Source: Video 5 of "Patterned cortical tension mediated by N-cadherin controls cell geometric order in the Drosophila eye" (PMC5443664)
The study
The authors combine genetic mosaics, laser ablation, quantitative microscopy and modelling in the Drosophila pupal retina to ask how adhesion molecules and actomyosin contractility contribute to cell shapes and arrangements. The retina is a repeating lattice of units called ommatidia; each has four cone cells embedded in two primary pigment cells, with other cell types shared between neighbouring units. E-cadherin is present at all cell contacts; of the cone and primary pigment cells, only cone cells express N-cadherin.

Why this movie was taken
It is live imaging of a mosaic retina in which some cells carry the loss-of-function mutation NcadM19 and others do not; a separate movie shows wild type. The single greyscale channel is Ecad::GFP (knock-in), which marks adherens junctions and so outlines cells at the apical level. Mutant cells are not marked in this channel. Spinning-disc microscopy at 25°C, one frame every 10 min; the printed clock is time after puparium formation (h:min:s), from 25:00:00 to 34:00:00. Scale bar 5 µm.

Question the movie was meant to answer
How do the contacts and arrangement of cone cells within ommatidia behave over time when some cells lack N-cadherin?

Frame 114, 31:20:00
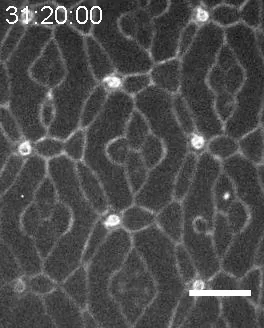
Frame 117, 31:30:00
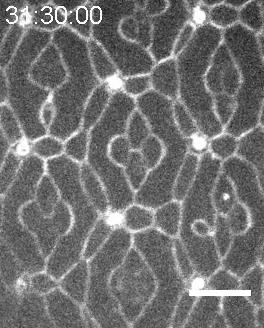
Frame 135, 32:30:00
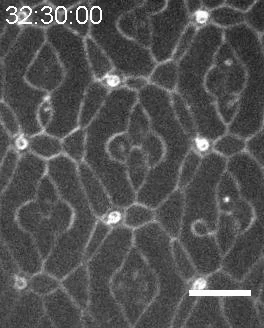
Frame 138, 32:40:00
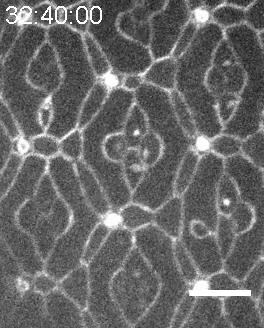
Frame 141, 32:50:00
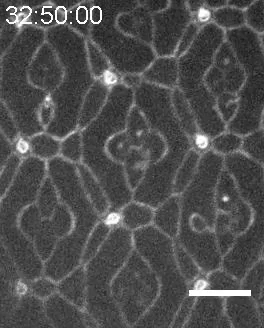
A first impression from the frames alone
The bridge may be a long-lived junction of one primary pigment cell with itself. From 30:40 the knob looks like a small ring nearly surrounded by a single primary pigment cell, with a thin Ecad::GFP tail toward the equatorial cell. If the cone–cone neck has fully closed, the two membranes meeting along that tail belong to the same pigment cell. Epithelia usually lack such self-contacts, so persistence for about three hours would be notable. The upper-left detachment has a different topology: that cell lies on the line between two pigment cells, so an ordinary pigment–pigment junction can fill the gap. The position of the lost cell may therefore decide which kind of link remains. Self-contact is an inference; a thin cone-cell neck is not excluded.

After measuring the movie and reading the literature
A pinched-off eye cell keeps a thread
In one unit of a fly eye with patchy loss of N-cadherin, one lens-making cell is squeezed almost out of its group of four and stays linked by a short bright E-cadherin strand for about three hours, but the movie cannot show whether that strand is a very thin neck of the cell or the surrounding pigment cell touching itself.

The decisive test, labelling the pigment-cell membrane or resolving the strand by electron microscopy, could not be run, and the E-cadherin measurements do not settle the question. What follows concerns one cell in one ommatidium.

In the lower-right ommatidium, a lateral cone cell bulges into its neighbouring primary pigment cell. Its neck is open at frames 86-98 and closes near frames 101-107. From frame 110 (31:00) the cell is a small ring joined to the other cone cells by a short bright strand, traced at 18 of 18 time points and still there at 34:00. The ring keeps its area, 1.2-1.5 um2 at 17 of 22 points, so the state is stable for about three hours. No other junction reaches the ring, so one pigment cell seems to surround it. The observation stands.

The nature of the strand stays open. A collapsed neck would be two cone-pigment junctions side by side; a closed one would let the pigment cell meet itself. The strand carries a median 2.0 times one wall of the lower cone cell, but only 12 of 17 points lie near two, and it also equals 0.8-1.03 ordinary pigment-pigment junctions. Against the knob's own wall its peak is only about 1.4 times, under two at 18 of 18 points, which weakens the neck reading. Width does not discriminate. At frame 155 the outer half dims to about one wall, perhaps a focus effect.

The upper-left detached cell lies on the line between two pigment cells, and its link also ends in a bright tip. The tip spot is therefore not specific to self-contact, and a rule linking position to junction type would rest on one case of each.

Figure 6B shows this ommatidium at 29:30 and 31:00 but the arrowheads and text address failed neighbour exchange in two other units. Its asterisks seem to leave only the pinched cell unmarked. The paper found raised Myosin-II around such lone cells, so pinching by heterotypic tension is plausible, but Myosin was not imaged here and the cause is untested. Wild-type Video 4 ends before this stage, so it is a weak control.

Verdict: a real observation with an undecided interpretation. I put a sub-resolution cone-cell neck at about 50%, pigment-cell self-contact at about 33%, and a leftover plaque or projection at the rest. The nearest opened work is the source paper itself; cells spreading around cone cells are described in PMC3886913. What is left as new is the persistent link in this one cell.

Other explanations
1) Self-contact of one primary pigment cell along a closed neck, about 33%. For: only one pigment cell visibly borders the knob; brightness and width match one pigment-pigment junction; peak is less than twice the knob's own wall at 18 of 18 points; frame 155 dips to about one wall. Against: two cone-pigment walls also fit; pigment membrane not marked; n = 1 at the resolution limit.
2) Leftover E-cadherin plaque or collapsed tip with no continuous junction, about 12%. For: bright end spot; the upper-left detached cell has a similar tip spot; gap at frame 155. Against: continuous at 17 of 18 points.
3) Projection or tilt, with a wider connection outside the chosen plane, about 5%. For: 1-um stacks with slices selected and registered. Against: geometry stable over about 3 h.
4) A third pigment cell, or a pigment-pigment border, at the knob: not seen in the angular scan.
Splicing or frame repeats: repeats are only triplets.

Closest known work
Nearest opened: PMC5443664 (source), which pictures this same cell in Fig. 6B and explains cone-cell rounding by heterotypic Myosin-II tension. What is left as new: the lateral cone cell's near-complete pinch-off and about 3 h of a persisting link, in one cell. PMC3886913 (opened for passages): cells expressing hbs spread around cone cells (one cell) or fully enwrap them (two cells); no pigment-cell self-junction or cone-cell neck in those passages. PMC8180261 (not opened, search abstract): slow cone-cell intercalation in the same tissue. PMC5931541 (not opened, search abstract): auto-fusion of a unicellular tube in C. elegans, a self-contact in another system. Autocellular junctions in fly trachea are recalled from memory and not tested here.

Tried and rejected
Brightness as a discriminator failed: two cone-pigment walls and one pigment-pigment junction predict the same value here, and the answer changes with the reference wall (2.0x the lower cone cell's wall, about 1.4x at peak against the knob's own wall). Width failed: tail and pigment-pigment widths are equal and near the resolution limit. End points were placed by hand; frames 110 and 146 gave broad, unreliable fits; frame 155 was not in the ratio table but is reported from a check. Upper-left link as a pigment-pigment control: about 0.5-2x cone walls with a bright tip, too variable to calibrate. Angular scan for a second bordering pigment cell: none. Searches for self-contact, autocellular junction and auto-fusion found no match in this tissue.

